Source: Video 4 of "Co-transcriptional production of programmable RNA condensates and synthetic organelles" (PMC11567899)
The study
The authors design four-armed RNA "nanostars", each a single RNA strand that folds while T7 RNA polymerase transcribes it from a DNA template. Arms end in self-complementary kissing loops meant to pair with loops of the same design. The study is cell-free; this movie is in bulk solution in sealed glass capillaries, with no cells or droplets.

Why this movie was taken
Two designs, A and B, are transcribed together at equal template concentrations, with the kissing loops of one or both replaced by scrambled sequences (overbar, Ā or B̄). Left panel: A with B̄; middle: Ā with B; right: Ā with B̄. Red is malachite green bound to the aptamer in A or Ā; cyan is DFHBI bound to the Broccoli aptamer in B or B̄; both together look white. Contrast-enhanced epifluorescence at 30 °C, every 15 min for 10 h, then every 30 min; printed clock 0 to 48 h 30 min. Time 0 is the start of imaging, 1–2 h after mixing. Scale bar 50 µm.

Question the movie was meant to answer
How is each RNA distributed over time when one or both designs carry scrambled loops?

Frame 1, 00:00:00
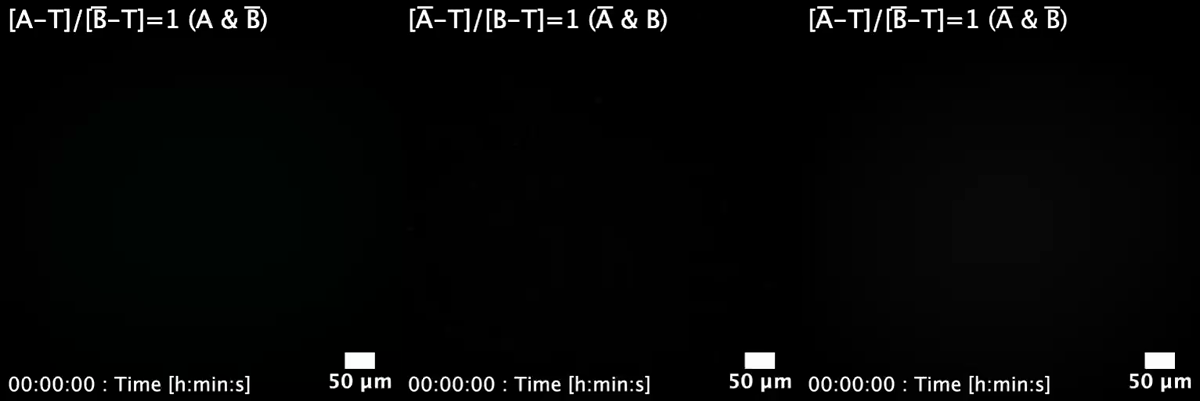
T7 RNA polymerase is copying two DNA templates side by side, and each transcript folds as it emerges into a four-armed nanostar. An intact kissing loop at the tip of each arm can base-pair with the same loop on another star of its design. With four such arms, a star can join several neighbours, and once enough RNA has accumulated, such multivalent networks can separate from solution as RNA-rich condensates. Scrambling the loops should remove the stickiness while leaving the fold and the light-up aptamer in place: malachite green reports A or Ā, and DFHBI bound to Broccoli reports B or B̄. The three mixtures therefore ask whether each design condenses through its own loops, and whether a non-sticky partner made in the same tube stays dissolved, is excluded or gets carried along.

One to two hours after mixing, little aptamer signal has built up. The A and B̄ mixture and the doubly scrambled mixture give only a very dim, smooth glow, fitting dilute, dissolved RNA, although its central brightening is probably uneven illumination. The Ā and B mixture is nearly dark, with no body clear enough to call a condensate. Transcripts are probably still too scarce to form visible assemblies, but clusters below the resolution or contrast limit cannot be excluded.

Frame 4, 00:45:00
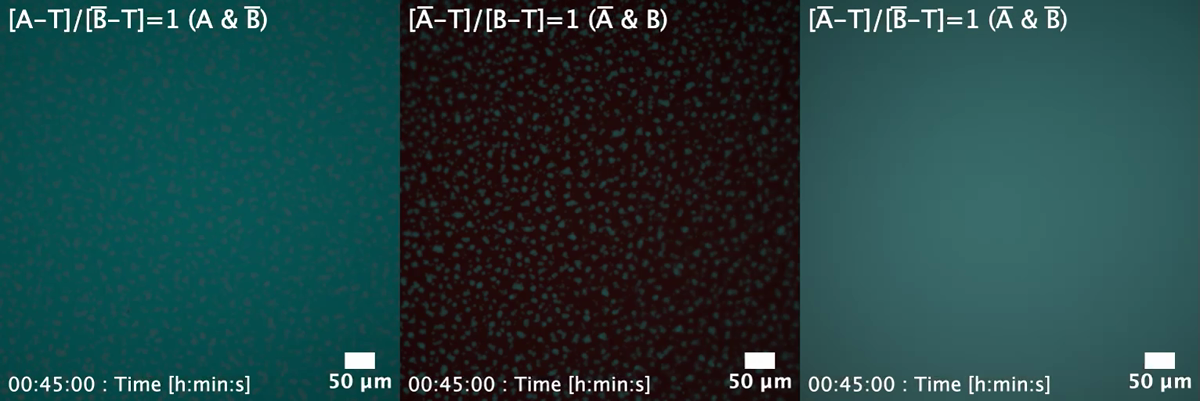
Transcription has pushed the sticky nanostars past the point where they stay dissolved, and each intact design condenses without a sticky partner. B separates first: tiny Broccoli-bright specks are visible by 15 min and grow into many irregular bodies about 10 µm across by 45 min, probably by taking up new transcripts and fusing. The solution around them carries mostly malachite green signal, so B has largely gathered into condensates while Ā remains dissolved. A bodies emerge faintly by about 30 min, within a rising, diffuse B̄ glow. That apparent delay could mean slower A production or weaker loop pairing, but the bright B̄ background would also hide small A condensates.

The doubly scrambled mixture brightens in both channels yet stays smooth, so RNA accumulation alone is not enough; intact loops are needed. Whether the condensates exclude their scrambled partners is still unclear, because dissolved RNA above and below them also contributes light.

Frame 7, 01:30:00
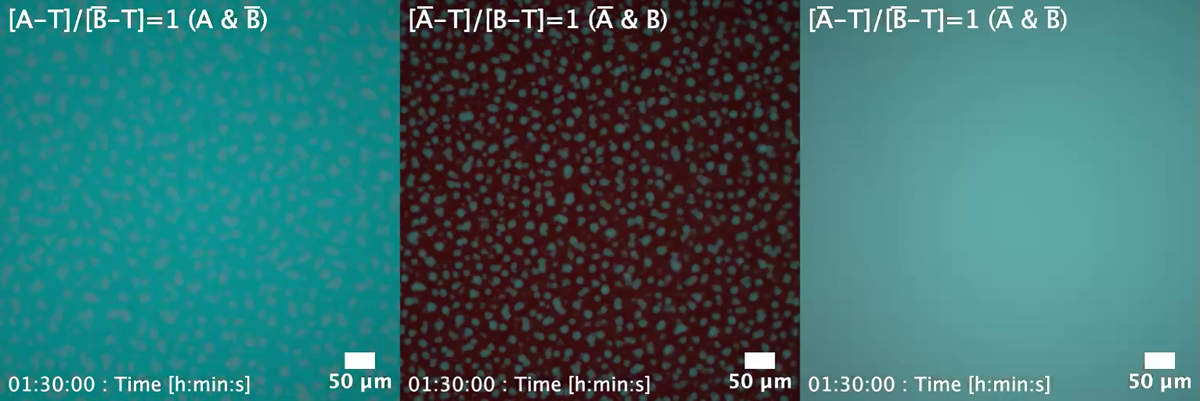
Continuing transcription is now feeding two different fates. Sticky stars enlarge the condensates, while scrambled stars accumulate in solution. B bodies become larger, rounder and about a quarter fewer, with a typical width near 14 µm, consistent with growth from new RNA plus fusion. The rounding suggests that kissing-loop bonds break and re-form, letting the network flow. Paired and elongated bodies persist, so that relaxation is probably slow. Broccoli signal between them stays low as the Ā glow rises, as expected if B dissolves only up to a saturation limit and the excess joins the dense phase.

A bodies are somewhat larger and less round. That need not mean stiffer loops: larger drops take longer to round, and faint malachite green contrast against the strongly rising B̄ glow blurs their outlines. In the paper's movie of single designs, A is likewise larger and a little less round than B at this stage. Broccoli signal is about 3% lower inside A than beside it, so A does not concentrate B̄ and may partly exclude it. The doubly scrambled mixture also brightens but stays smooth, strengthening the case that intact loops are required.

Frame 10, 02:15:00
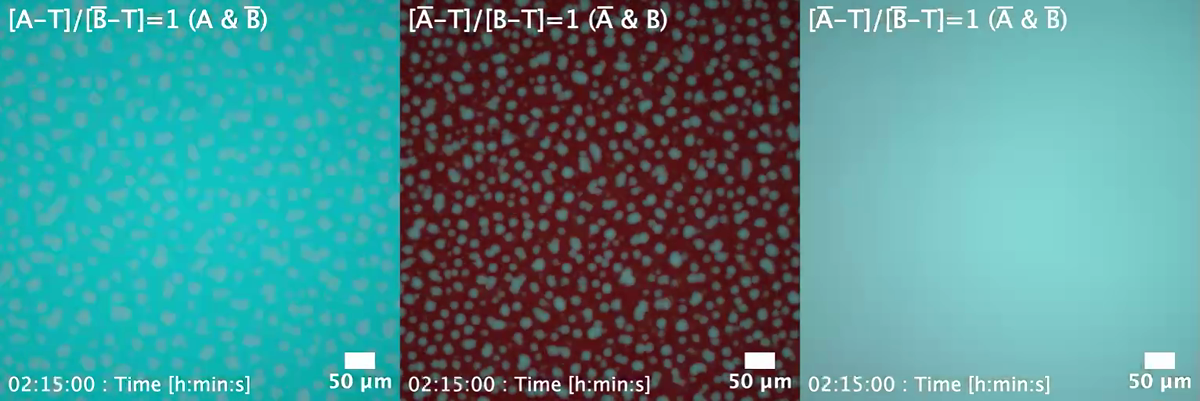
Transcription is still supplying RNA, and the condensates are now growing mainly in place. Most B bodies keep their positions from one frame to the next, so they have probably settled on the capillary floor, where new B stars can join them and neighbours fuse as they swell into contact or as others land beside them. In one spot, a cluster of small B bodies joins into a hooked shape by 02:00 and has largely filled in by 02:15. Other joined bodies stay elongated for 15 min or more, supporting a viscous liquid whose loop bonds rearrange slowly.

A bodies also enlarge and become somewhat smoother, so A can flow too. Inside them the Broccoli signal looks no stronger, perhaps slightly weaker, than in the brightening B̄ solution, hinting at exclusion. Ā likewise rises around B without clearly concentrating in it, though out-of-focus light blurs both comparisons. The doubly scrambled mixture keeps brightening but stays smooth.

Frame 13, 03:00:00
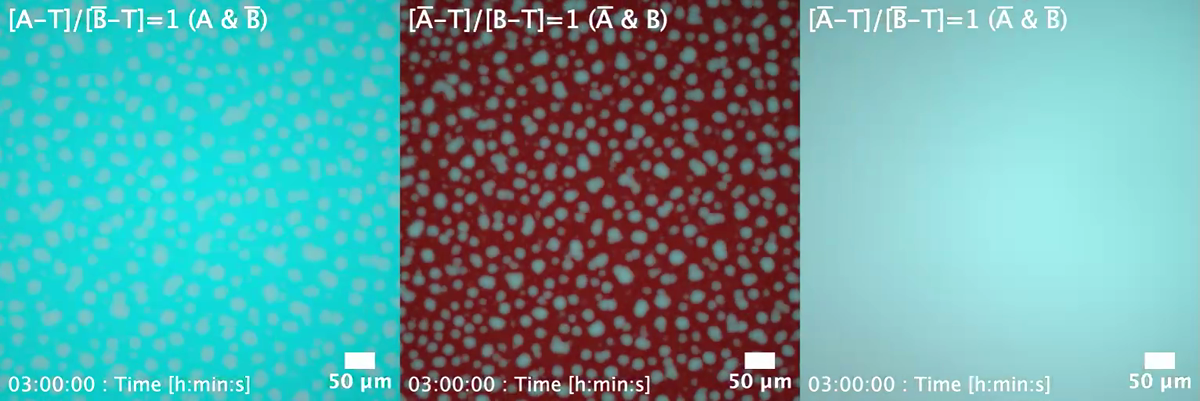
Loop-driven fusion and relaxation now shape the A condensates as clearly as they did B. One notched A body, apparently several joined bodies at 02:30, fills in to a compact shape by 03:00, while a long curved neighbour only shortens and thickens slightly over the full 45 min. Many angular bodies become rounder in place. Surface tension is therefore pulling A into compact shapes against a viscous network whose kissing loops must break and re-form; contact with the glass may slow the larger bodies further.

As transcription keeps raising dissolved B̄, Broccoli signal looks increasingly weaker inside A bodies than around them. This strengthens the case for partial exclusion, probably because B̄ gains no loop bonds there and the dense network leaves it less room. B bodies also coarsen, with fewer small ones between them, but Ā shows no equally clear deficit inside B. The doubly scrambled mixture brightens further without forming visible bodies, so RNA is still accumulating.

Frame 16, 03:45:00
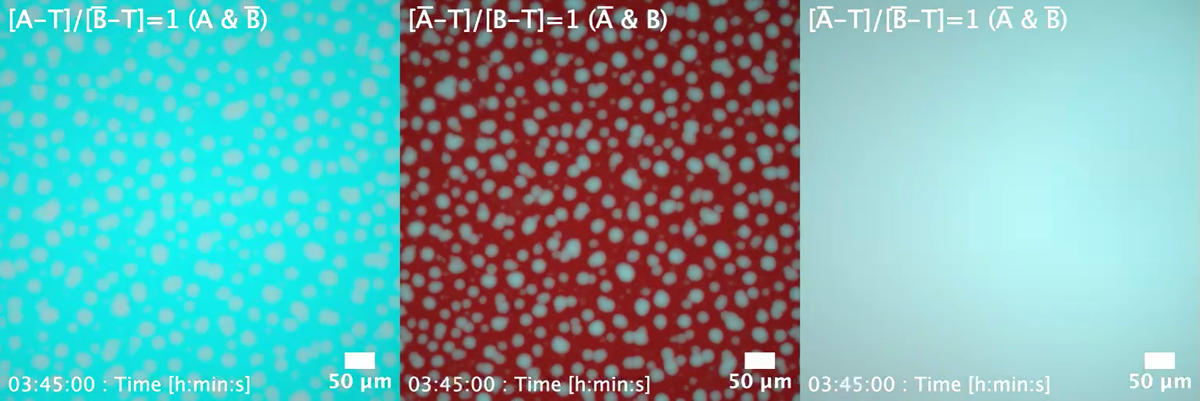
Arrivals from the solution and slow fusion are now reshaping an already settled population. Large B bodies stay almost in place, while fainter, blurred ones appear beside them. By 03:30 several press against one large body, and by 03:45 they form a lobed cluster with it. These are probably small condensates that formed higher in the capillary and are sinking, which supports the earlier idea of landing. Elsewhere, a two-lobed B body becomes a single bean shape and a branched one fills in over about 45 min, so the loop-bonded network is still fluid but viscous.

A bodies also round and enlarge slightly. Dissolved B̄ keeps brightening while Broccoli signal inside A lags further behind, now about 8% below the solution beside it, strengthening the case for partial exclusion. B now shows the same trend for the first time: malachite green inside it, level with its surroundings at 03:00, is about 3% lower. Light from solution above and below probably hides most of the true deficit. The doubly scrambled mixture brightens yet stays smooth, so even this much additional RNA does not condense visibly without intact loops.

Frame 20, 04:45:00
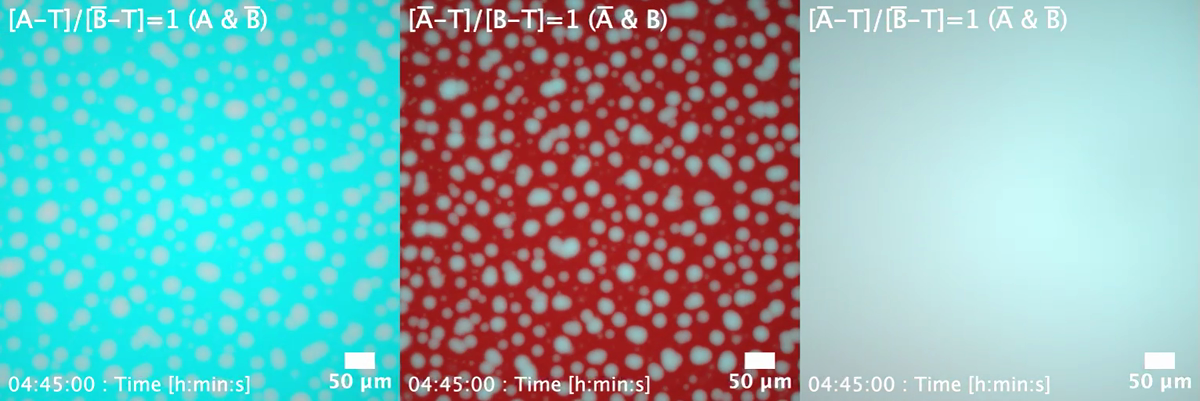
Slow fusion is now the main process reshaping the B condensates. A cluster of several B bodies merges into a lobed mass by 04:15 and a smooth oval roughly 35 µm long by 04:45. A neighbouring pair bridges into a V by 04:15, and its notch is still only partly filled half an hour later. Water-like drops this size would be expected to round up in a fraction of a second, so the delay reflects a network that can flow only as kissing loops let go and find new partners; drag on the glass probably adds to it. The combined size of the B bodies still rises by roughly a tenth, so new RNA is still joining, and faint, tiny B specks remain between the large bodies, either late arrivals sinking from above or new condensates.

A bodies also round and merge in place, with hardly any further gain in their combined size and still less Broccoli signal than the B̄ solution. Ā keeps brightening around B. Malachite green inside the B bodies rises too, mostly from solution above and below them, but it slips to about 4% under the surroundings, in line with weak exclusion. The doubly scrambled mixture stays smooth and brightens only slightly, almost entirely through malachite green.

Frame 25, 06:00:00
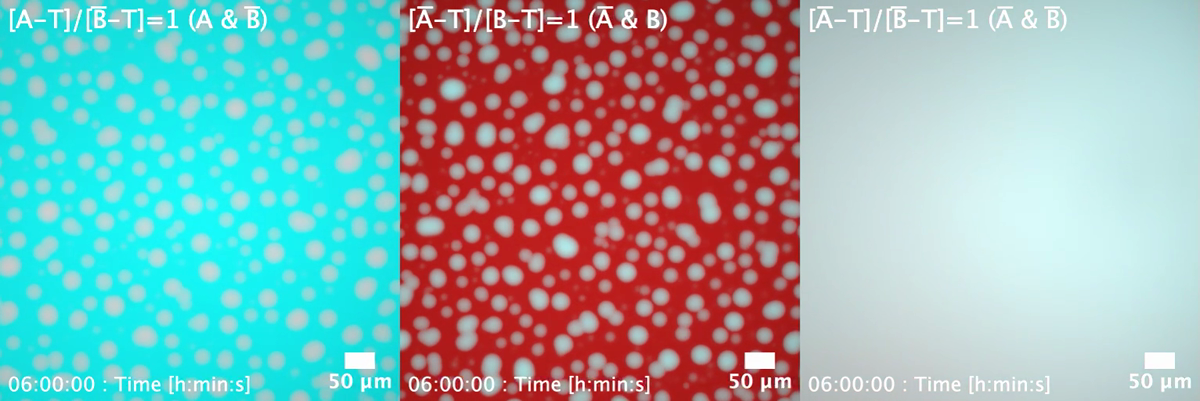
Loop-bonded B networks complete fusions that began more than an hour ago, while new ones start. The V-shaped pair fills its notch to a shallow dent by about 05:15 and is a nearly smooth oval by 06:00, so bodies about 30 µm across need around an hour or more to relax. A curved neighbour swallows the body beneath it and thickens into a compact, blunt triangle. Merged bodies also shine more strongly for Broccoli, probably because they stand taller and epifluorescence collects light through their full depth.

Small, faint B bodies gather into new clusters, showing that late arrivals still feed coalescence, although fewer specks now lie between the large bodies. Dissolved Ā keeps brightening; malachite green inside B climbs almost as fast but stays about 5% lower, so exclusion is consistent but weakly resolved.

A bodies only round and merge slightly, without gaining combined size. Broccoli signal in their B̄ surroundings is flat, and just as flat in the dimmer margins and in the doubly scrambled mixture, well below the display limit. This is therefore a real plateau in Broccoli light: B̄ output may have slowed, or free DFHBI may be running short. The doubly scrambled mixture stays smooth, with only a slight shift toward malachite green.

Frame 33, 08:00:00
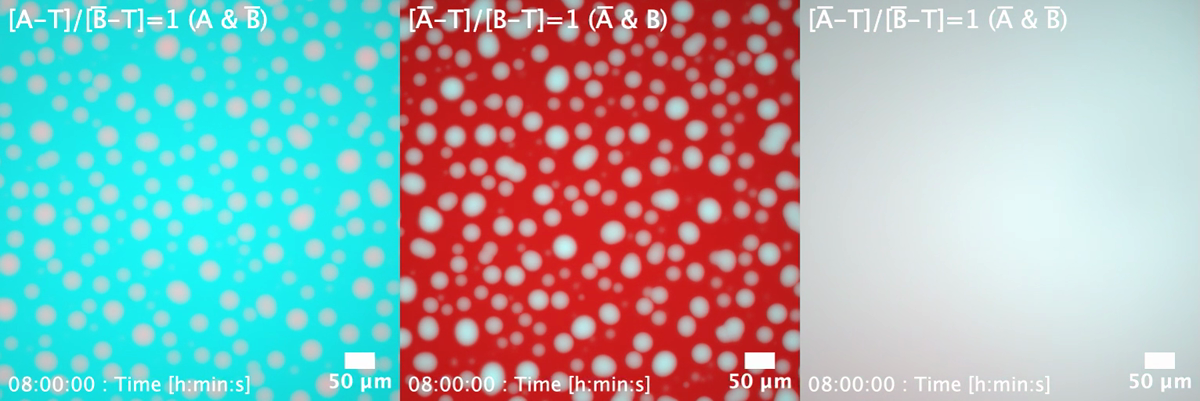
Rearranging loop bonds let the B condensates finish many of their fusions, leaving a sparser population of larger, rounder bodies. A loose cluster of small B bodies joins into a lobed mass by 06:45 and is a compact oval by 08:00. Over the same time, a three-lobed body becomes a blunt triangle, then nearly round, and a peanut nearly 60 µm long shortens into a broad oval. Necks fill first, while the last rounding takes an hour or more. Neighbours still meet: one pair touches around 07:00 and remains elongated at 08:00, so the network is still fluid.

Malachite green inside B is about 4% below its surroundings in small bodies and 7% in the largest, which also look most Broccoli-dominated. That dependence on size supports exclusion, since taller bodies would displace more Ā solution.

A bodies round further, with some merging. Their Broccoli deficit also deepens with size, to about 12% in the larger ones. The combined size of A and B bodies no longer grows, so little new sticky RNA seems to be joining. The doubly scrambled mixture stays smooth but drifts toward malachite green while Broccoli is flat. More Ā is one explanation; slow dye binding or aptamer folding would fit better if A output has also slowed.

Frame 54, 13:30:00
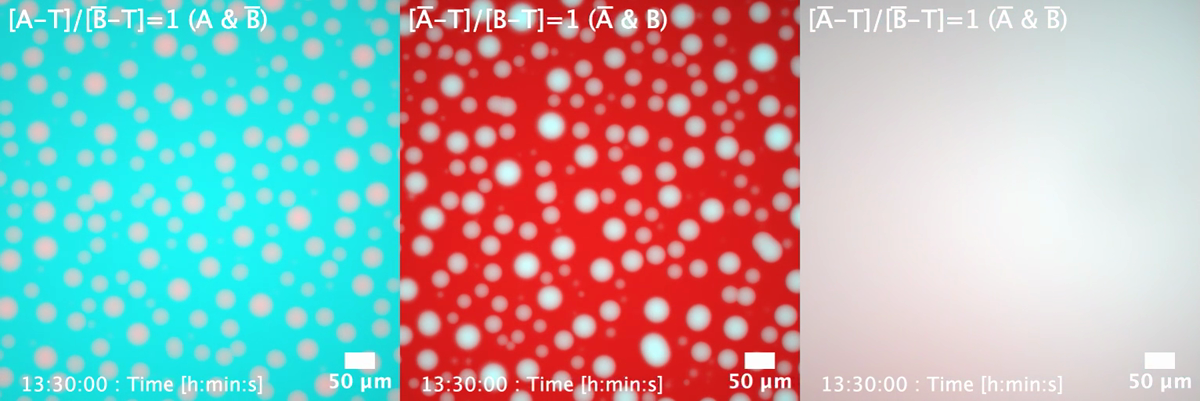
Fusion, rather than visible growth from new RNA, now dominates both condensate populations. Two B bodies, about 33 and 40 µm across, touch by 09:00, form a peanut by 10:00, are oval by 11:00 and nearly round by 12:30. Another cluster takes in a third body and also becomes a single sphere. The loop network therefore still rearranges over hours, with no sign of setting into a gel. Meanwhile, isolated B bodies barely change size, and small ones persist beside large ones. Supply of new B has probably slowed, and transfer of stars through solution (Ostwald ripening) looks weak. By 13:30 most bodies are round and fewer are close enough to meet.

A fuses too, in at least half a dozen pairs. Two that each give a body about 35 µm across touch near 11:00 and are nearly round two to two and a half hours later. Allowing for their smaller size, that is the same pace as the B pair, so A and B networks flow about equally well.

Ā brightens further around B although A and B bodies do not swell, so slow dye binding or folding may contribute more than new transcripts. A bodies still show less Broccoli signal than the B̄ solution. The doubly scrambled mixture stays smooth while drifting further toward malachite green, so colour balance alone cannot give RNA ratios.

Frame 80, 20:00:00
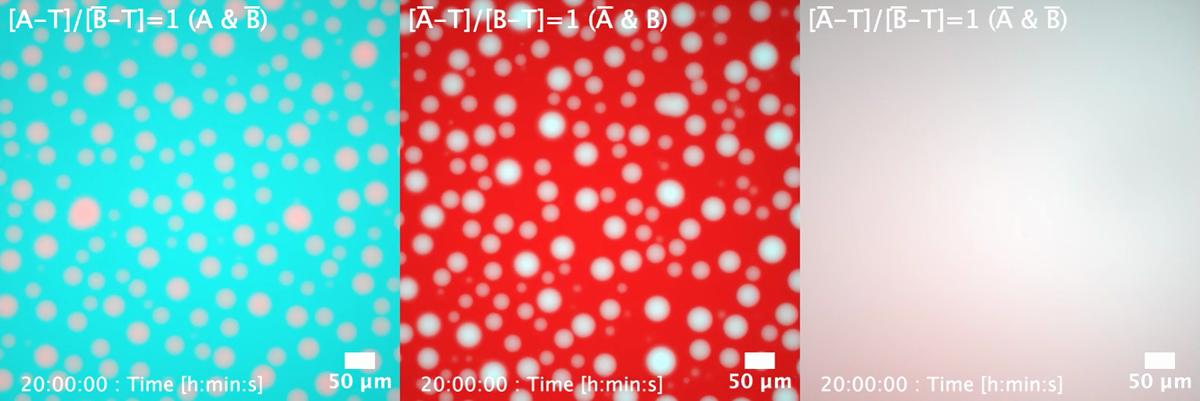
Occasional fusion still coarsens both condensate populations, and the loop network shows no clear hardening after most of a day. Two settled B bodies, each about 35 µm across, creep together and touch by 16:30. They form a single elongated body an hour later and are nearly round by 20:00. That is close to the roughly 3.5 h taken by the 09:00 pair. Nearby, two smaller B bodies fuse into an oval that then meets a larger neighbour and begins merging with it.

A also remains liquid: one body takes in neighbours in succession from about 16:00 and by 20:00 is almost a sphere, close to 60 µm across. This large A body shows stronger malachite green and less Broccoli signal than its neighbours, mirroring the Broccoli-rich large B bodies. Taller bodies displacing more partner solution would explain both, which supports exclusion of the scrambled partner by each design.

Some neighbours do not fuse: two large A bodies sit almost touching throughout, so closeness alone is not enough. Isolated bodies barely change size, so new RNA and Ostwald ripening contribute little. Ā rises only slightly around B. The doubly scrambled mixture stays smooth.

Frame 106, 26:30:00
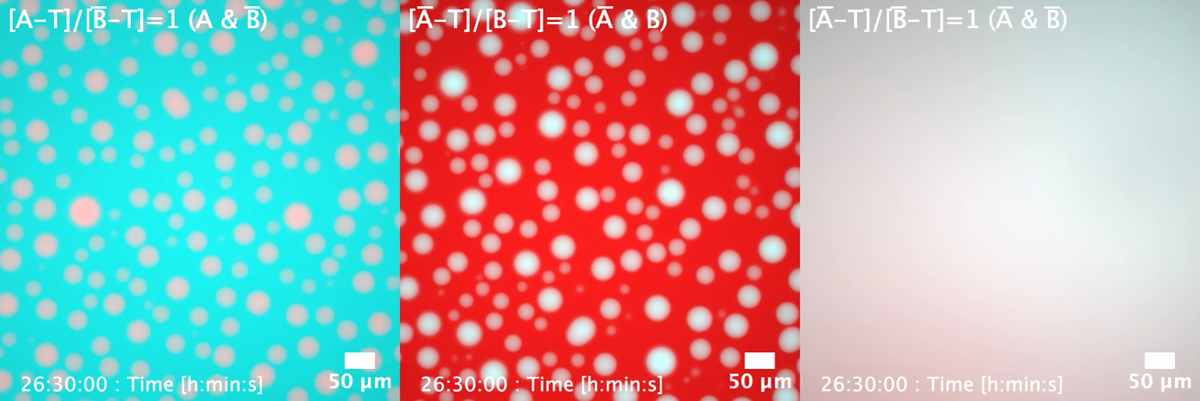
Loop-bonded networks in both mixtures can still merge and flow after a full day, but most condensates are now too far apart to meet. Two B bodies, each about 35 µm across, move together by about 21:00, form a peanut by 22:00 and an oval by 23:00, and are nearly round between 24:30 and 25:00. That is about the 3.5 h seen earlier, so the network shows no clear ageing. A slightly smaller B pair fuses in the meantime, and another is a peanut at 25:30 and a short oval by 26:30.

Two A bodies that had sat almost touching since before this interval finally bridge between 24:30 and 25:00 and are a blunt oval by 26:30. Once joined they relax as fast as B pairs of that size. Starting contact, not flow, was the slow step, perhaps because a thin film of solution has to drain or the bodies must drift the last micrometre.

Newly merged B bodies look richer in Broccoli signal, while large A bodies stay poor in it, again fitting partner exclusion. Isolated bodies barely change, so neither ripening nor new RNA supply is conspicuous.

The doubly scrambled mixture stays smooth, but its earlier drift toward malachite green partly reverses. Dye fading or loss of aptamer-bound dye could explain this; it need not reflect new B̄.

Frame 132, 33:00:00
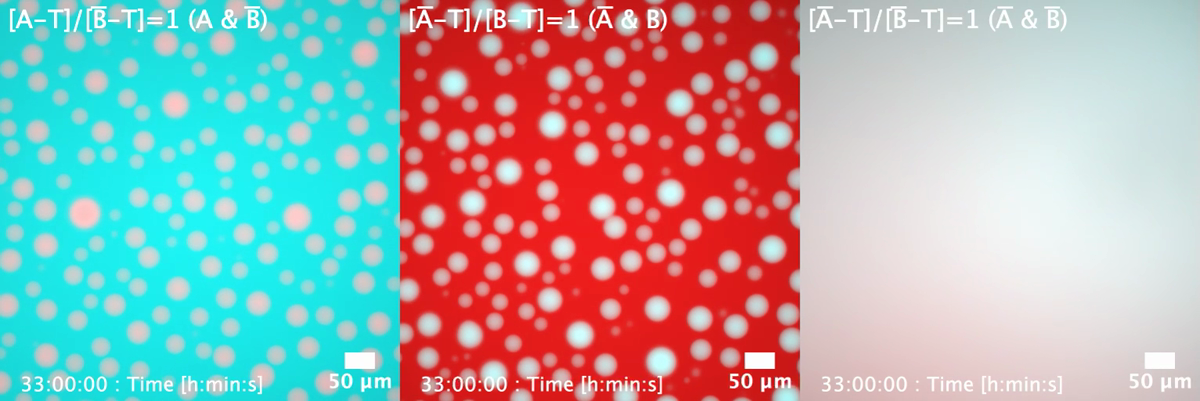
Fusion remains the only conspicuous process remodelling the condensates, and the B network still flows after more than 30 h. A B body about 40 µm across meets a smaller neighbour and is bridged to it by 28:30. They form an oval by 29:30 and are nearly round by 30:30, about 2.5 to 3 h after contact. That is a little quicker than the roughly 3.5 h of equal pairs, as expected when a small body merges into a large one, so kissing-loop exchange has not visibly slowed. While it rounds and afterwards, the merged body creeps about 10 µm and comes up against a third, which has not moved, by 33:00. Settled condensates are therefore not pinned to the glass, though nothing here shows what moves them. The A and B ovals left at 26:30 also become round.

Isolated bodies keep their sizes and scrambled RNA remains outside, which fits a population limited by rare encounters. The Ā glow around B dims slightly, and the smooth doubly scrambled mixture drifts further toward Broccoli. Fading malachite green signal probably explains both; some RNA loss is possible, but the condensates show no obvious shrinkage.

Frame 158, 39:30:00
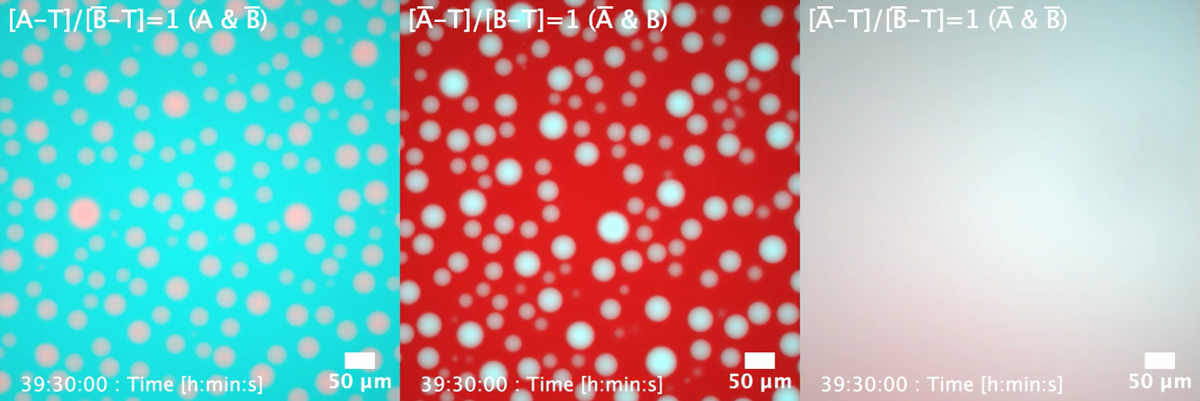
Surface tension is still pulling B condensates together through rearranging kissing-loop bonds, even after 36 h. The B body that had drifted against a third at 33:00 is bridged to it by 34:00. They form an oval by 35:00 and are nearly round by 37:00, or about 4 h from contact. Allowing for its larger size, this pair relaxes about as fast as those at 9 or 20 h, so the network shows no clear ageing. The product, roughly 50 µm across, is close to what adding the volumes of two near-spherical bodies predicts. It is also among the most Broccoli-dominated, as expected if a taller body displaces more Ā solution. Elsewhere, two small B bodies, one of which has just absorbed a fainter speck, meet near 36:00, form one oval by 37:00 and are nearly round by 38:00.

Other B bodies and nearly all A bodies keep their size and place, so the lack of fusion in A probably reflects few encounters rather than hardening. Ā dims further around B, and the smooth doubly scrambled mixture loses more malachite green. In the paper's movie of single designs, Ā alone fades in the same direction while B̄ keeps its Broccoli signal, which fits malachite green loss needing no partner RNA; RNA loss remains possible.

